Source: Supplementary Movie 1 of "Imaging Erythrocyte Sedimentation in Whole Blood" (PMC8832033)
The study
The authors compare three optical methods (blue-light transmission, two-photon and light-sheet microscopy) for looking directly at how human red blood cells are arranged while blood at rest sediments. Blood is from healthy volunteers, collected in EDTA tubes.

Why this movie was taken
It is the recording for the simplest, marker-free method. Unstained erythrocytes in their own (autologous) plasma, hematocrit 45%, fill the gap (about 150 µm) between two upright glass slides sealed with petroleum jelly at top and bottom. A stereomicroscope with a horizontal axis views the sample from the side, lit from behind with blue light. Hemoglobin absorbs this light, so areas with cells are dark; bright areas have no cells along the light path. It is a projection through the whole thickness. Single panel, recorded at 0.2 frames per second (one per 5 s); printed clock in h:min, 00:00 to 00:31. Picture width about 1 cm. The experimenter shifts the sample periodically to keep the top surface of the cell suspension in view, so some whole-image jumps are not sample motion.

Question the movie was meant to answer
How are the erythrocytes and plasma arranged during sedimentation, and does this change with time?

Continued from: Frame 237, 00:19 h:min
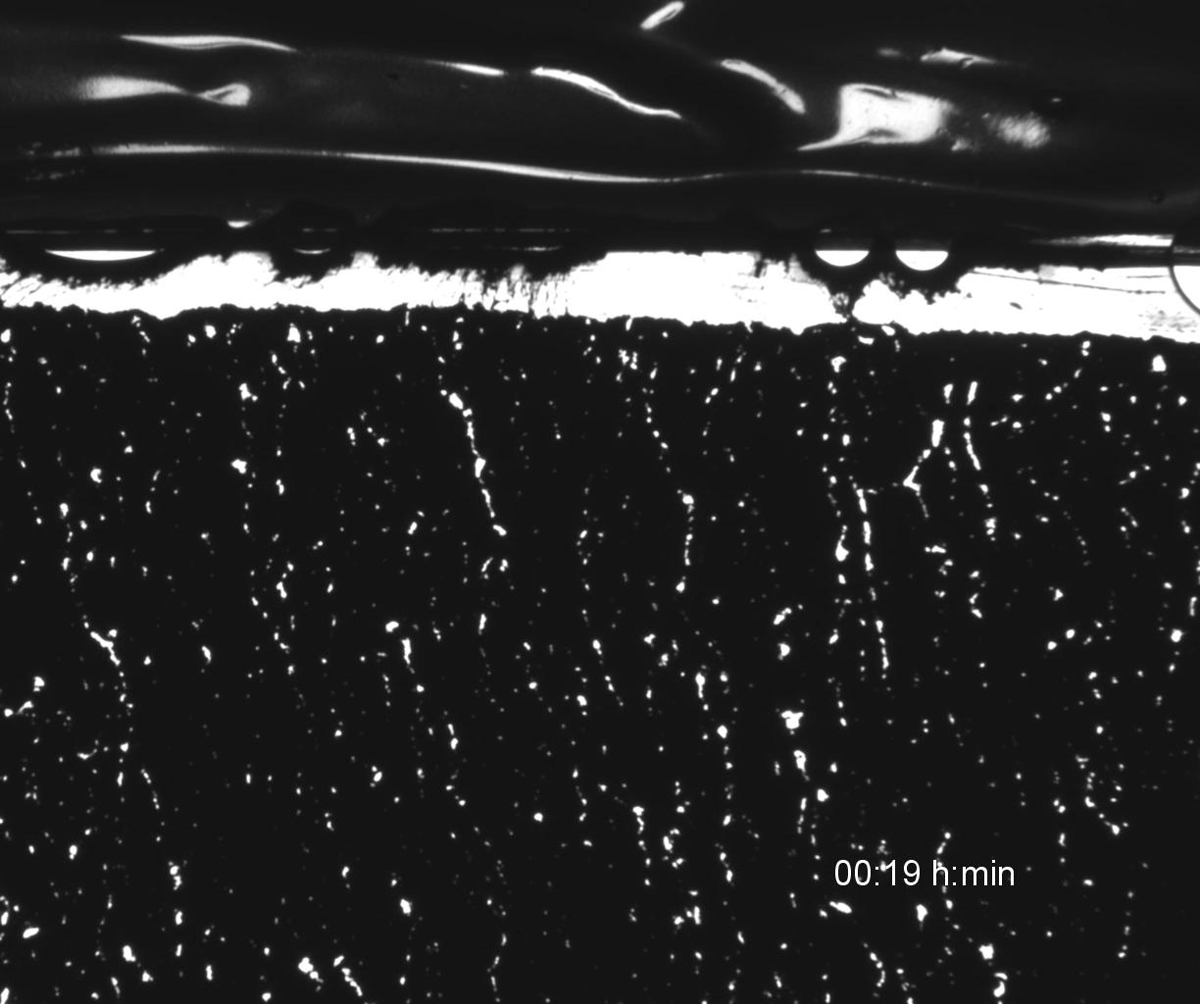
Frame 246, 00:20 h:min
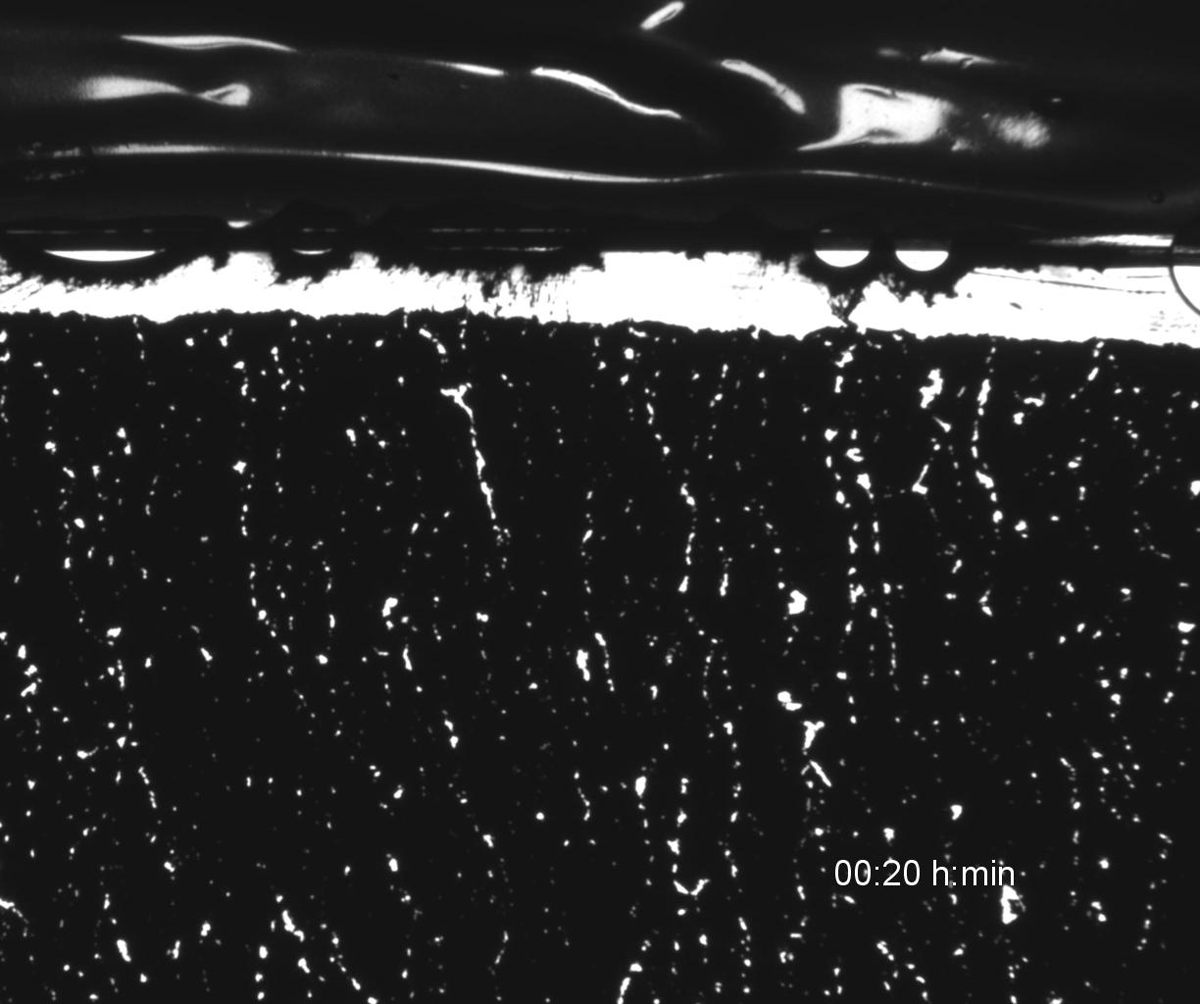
The erythrocyte network reroutes plasma between tracks, and the suspected side connection now looks real. A thin, beaded link about 0.4 mm long brightens between the right-hand branch of the outlet and the neighbouring bend. A new pocket then swells above the bend, just below the cell surface, while the oblique path feeding it thins and the link and branch break back into beads. This order favours plasma crossing sideways over two tracks merely overlapping at different depths, although some supply could come from hidden paths. Plasma probably takes whichever weak gap between rouleaux resists least, even if it runs nearly horizontally.

The adjacent track extends beads up to the plasma layer. Left of centre, the channel that had stopped short gains gaps leading to the layer as its lower end fades, so it is probably beginning to discharge. The stalled deeper pocket creeps upward only about 0.2 mm, with another close behind, suggesting its bottleneck is yielding slowly. The erythrocyte surface sinks by some tens of micrometres.

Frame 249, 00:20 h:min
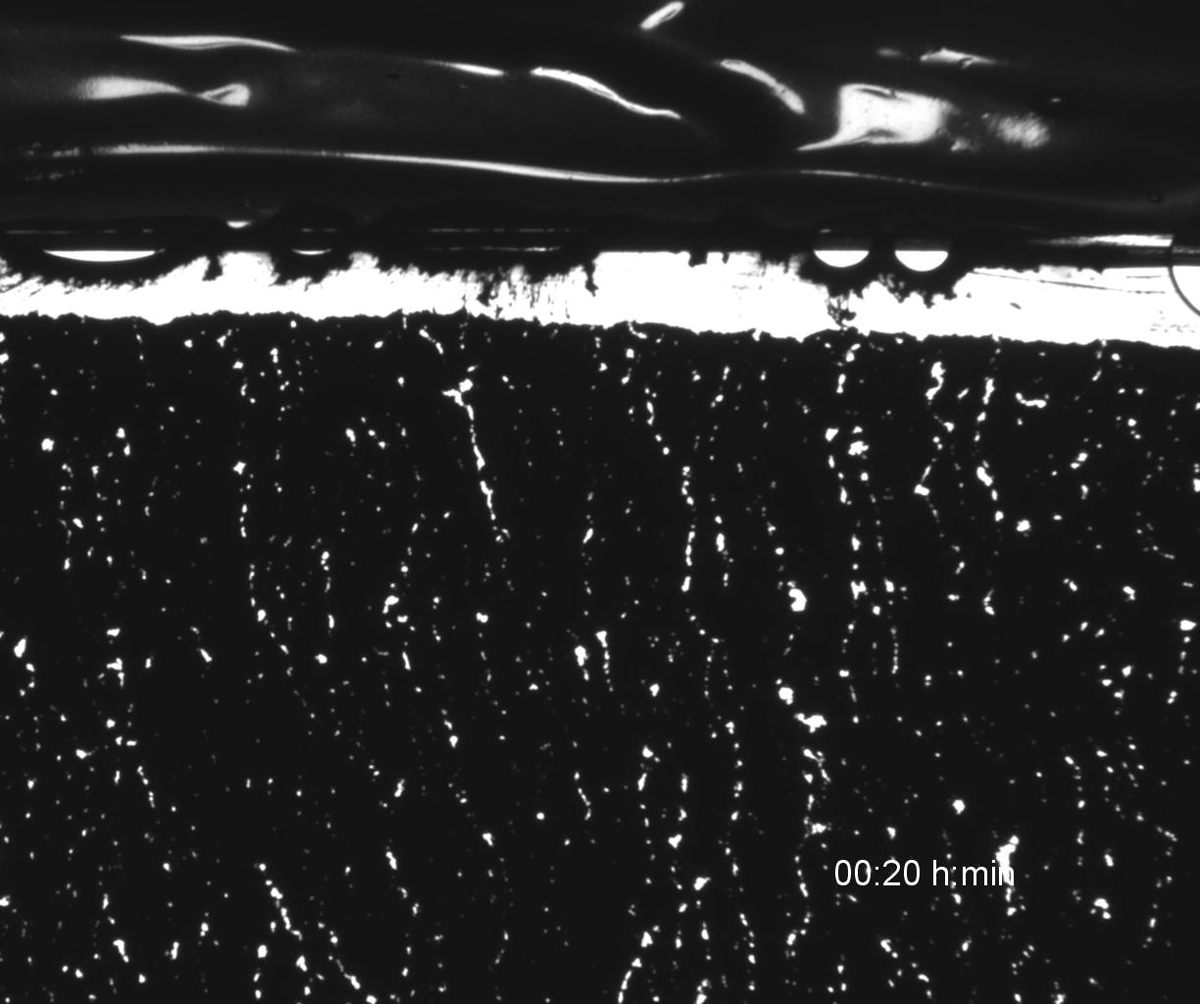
The erythrocyte network passes plasma upward in several tracks at once, and bottlenecks decide where it pauses. To the right of and below the shared outlet, the front of a deep pocket stretches up by nearly 0.4 mm in about 15 seconds (roughly 25 µm/s) while its tail stays almost in place. It is faster than most earlier pockets, probably because plasma is breaking through a weak stretch of rouleaux.

Deeper along another track, a forked node flattens and its oblique branch breaks into beads, while gaps below brighten into a winding chain more than 1 mm long. New plasma therefore seems to arrive from beneath, while the swollen pocket above hardly moves, probably still held back. The earlier side link fades as the pocket above its bend narrows, consistent with a brief bypass.

In the plasma layer, cells bridging it above the outlet loosen, and a dark strand, probably aggregated cells, now hangs from the seal. The main cell surface barely drops.

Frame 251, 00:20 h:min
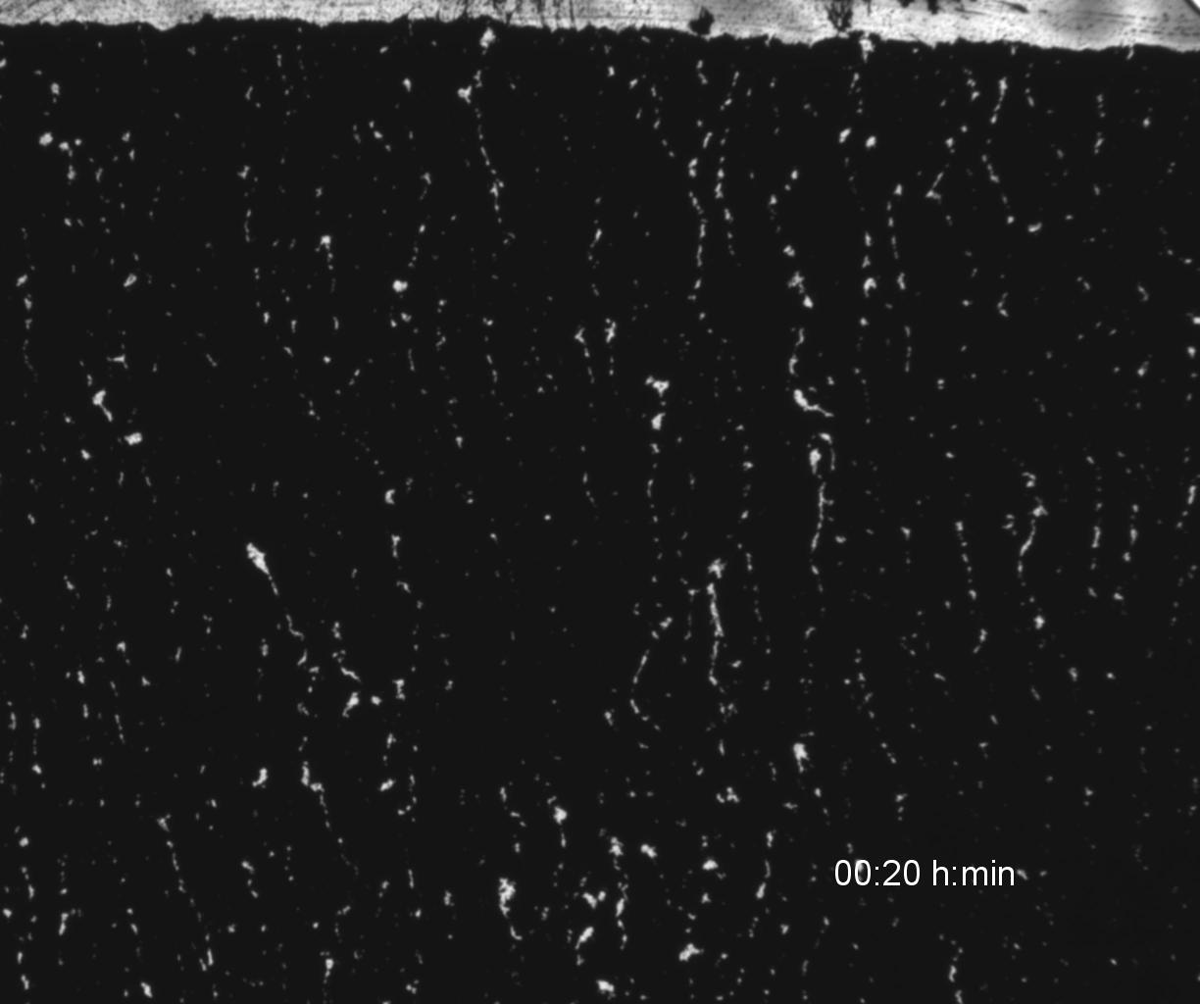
The erythrocyte network is channelled well below the depth seen so far. The sample has been moved up by about 2.5 mm, exposing deeper cells crossed by similar beaded, near-vertical tracks and swollen pockets more than 7 mm below the plasma layer. Plasma is therefore probably being squeezed out through much of the network's height, which fits the repeated refilling from below.

After aligning the tracks, their bends still match, so the network kept its architecture through the move. The plasma inside changed more than in the step just before: left of centre, a pocket now sits directly under the plasma layer above its former fork; lower down, several pockets stand 0.3–0.5 mm higher or trail longer channels. Recording probably paused for about half a minute while the sample was moved: the network's slow sideways spreading and vertical shortening advance across this one step by as much as they did in roughly 30 seconds before it. Over that time the rises correspond to ordinary speeds near 10–17 µm/s, so the move need not have jolted plasma loose. Dimmer illumination also means thinner tracks need not have drained.

The erythrocyte surface has barely receded relative to the tracks. A dark clump about 200 µm wide now lies just above it, probably aggregated cells shed from the seal.

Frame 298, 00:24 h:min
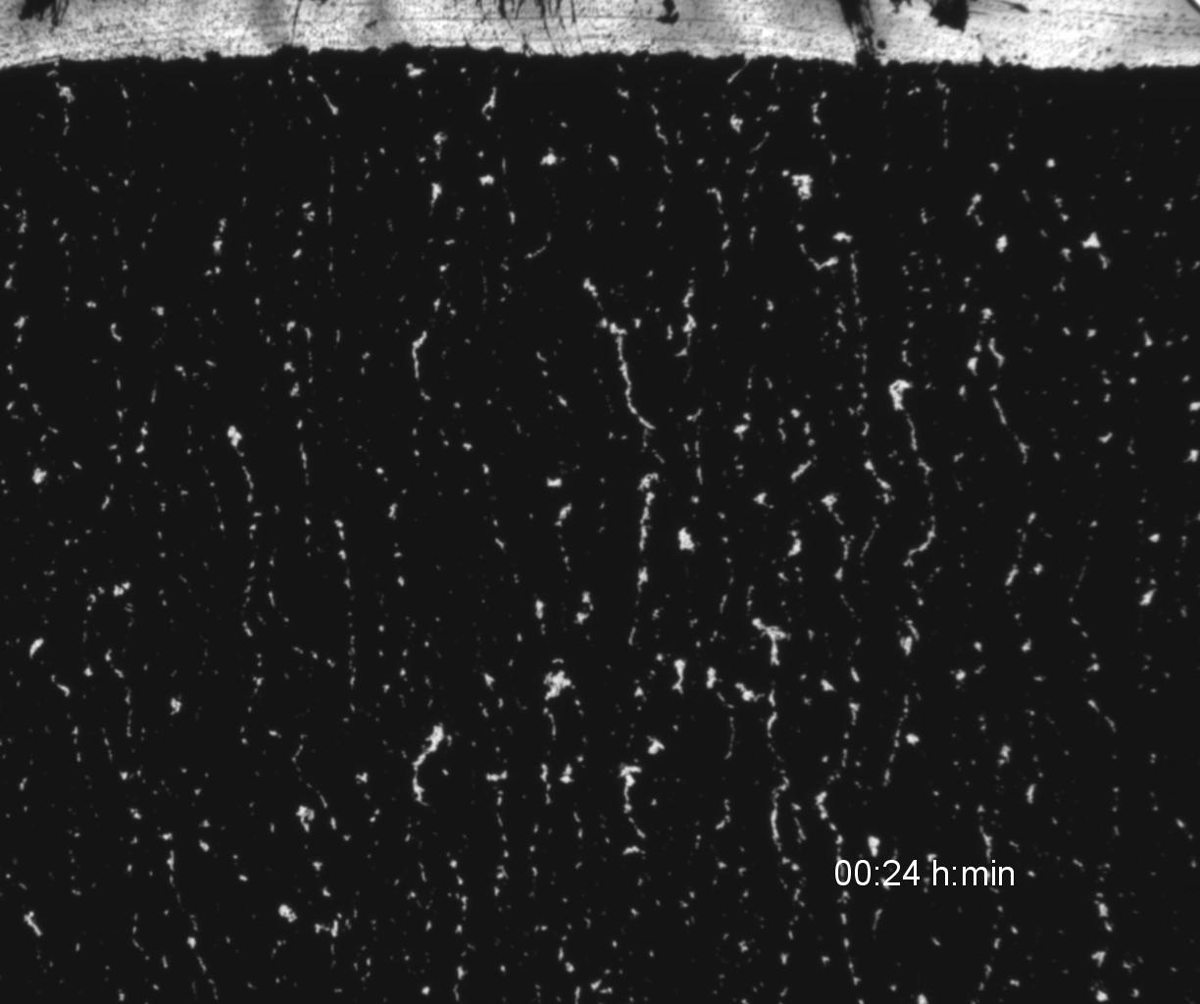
The erythrocyte network now drains through many more tracks. Over nearly four minutes, the number of separate openings grows by about a quarter and their area by almost half, including in the deep right region that was sparser at 20 minutes. Illumination recovers only slightly, so most of this is probably real, and the new chains appear progressively and carry swollen pockets. As rouleaux compact, the network probably yields at ever more weak points.

Individual routes still work in pulses. Left of centre, a pocket climbs about 1.5 mm in two minutes (roughly 12 µm/s), and a later one then occupies a similar course. Right of centre, gaps fuse into a long, nearly continuous string, then break back into nodes within about a minute. The former fork also rises and breaks up, so some junctions are short-lived.

The erythrocyte surface sinks about 150–300 µm, near 1 µm/s, while small gaps deeper than 6 mm hardly sink. The right half of the network also creeps sideways, away from the middle, at up to about 2 µm/s although the glass stays still. Sideways spreading, as well as plasma escaping upward, may therefore lower the surface. Both motions are far slower than the pockets, because plasma occupying only narrow tracks must replace the volume of the whole sinking network.

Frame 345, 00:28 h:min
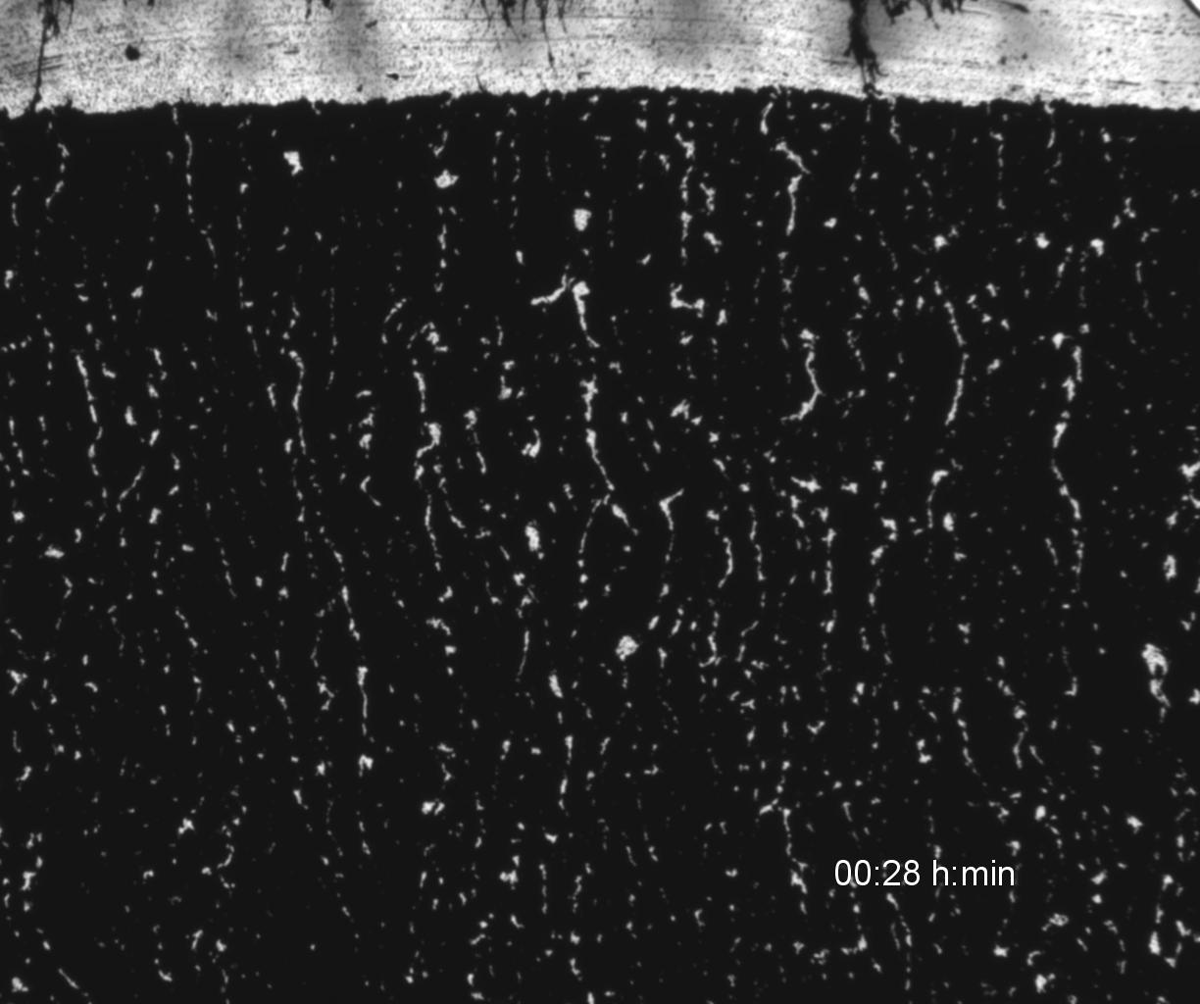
The erythrocyte network now sinks faster and carries its plasma channels down with it. The cell surface falls steadily by about 300–400 µm in nearly four minutes, roughly 1.5 µm/s compared with about 1 µm/s before. Small gaps deeper than 6 mm, which hardly sank before, now descend at about 0.6 µm/s, so the network still shortens but sinks as a whole too. More tracks now reach close to the plasma layer, so improved drainage may let it collapse faster; fading of the slow upward drift seen earlier could add to the change.

A bend on the right sinks about 0.4 mm, close to the surface's own drop, while plasma repeatedly opens the gaps around it. Earlier "fixed" bends were therefore fixed in the network, not in space. This bend also drifts sideways by about 0.5 mm, as do other tracks in the right half, whereas those on the left barely shift and the glass does not move. The network is therefore spreading as it settles.

The track through that bend grows into a nearly continuous channel almost 2 mm long, then partly beads again. Central paths also open, break up and reopen. Deep on the right, a large pocket apparently rises about 0.5 mm in 40 seconds, so plasma still outpaces the sinking cells roughly tenfold.

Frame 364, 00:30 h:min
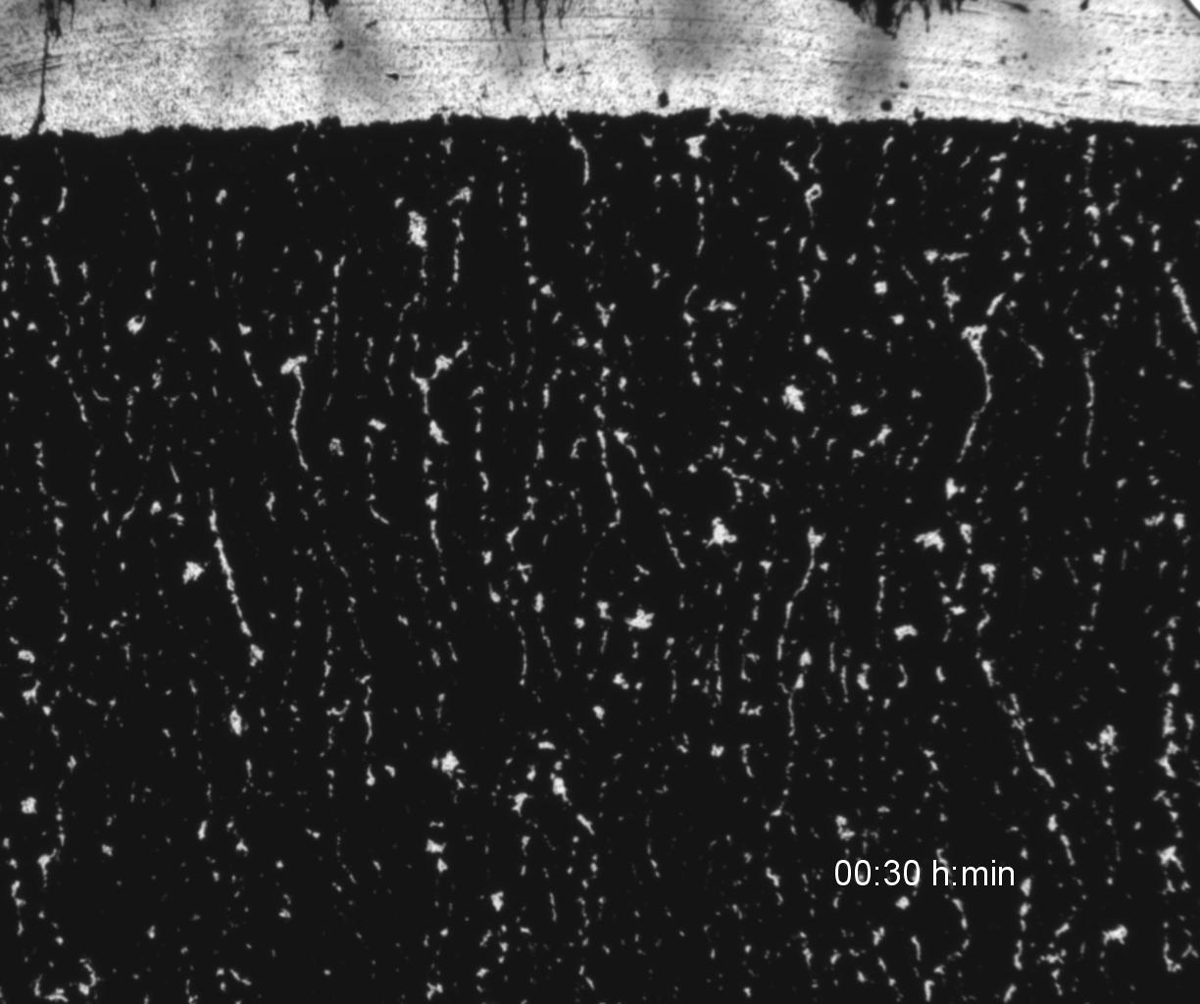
The erythrocyte network now collapses at about 2 µm/s, its cell surface dropping roughly 170 µm in just over a minute and a half. A bend in a central track sinks by a similar amount, again showing that the paths ride down with the cells. Small gaps more than 6 mm below now sink too, at about 1.3 µm/s, so the speed-up since 20 minutes runs through the whole visible depth. Better drainage, also lower down, could cause it, as could coarsening into larger, more permeable clusters or fading of the earlier upward drift of the suspension.

Plasma still travels in pulses. Near the centre, a forked pocket swells, feeds gaps above it and dwindles; later a short channel opens from that track into the plasma layer. To its left, a pocket stretches and then rises about 0.8 mm in 45–50 seconds (roughly 17 µm/s), leaving a beaded fork behind. Deeper on the left, beads fuse into a channel over 1 mm long.

The thicker strand bridging seal and cell surface has broken and dropped onto the cells, while a thin one near the left edge still spans the plasma. A clump shed nearby falls to the surface within about 20 seconds, so free aggregates still outpace the network, which must squeeze plasma through itself to sink.

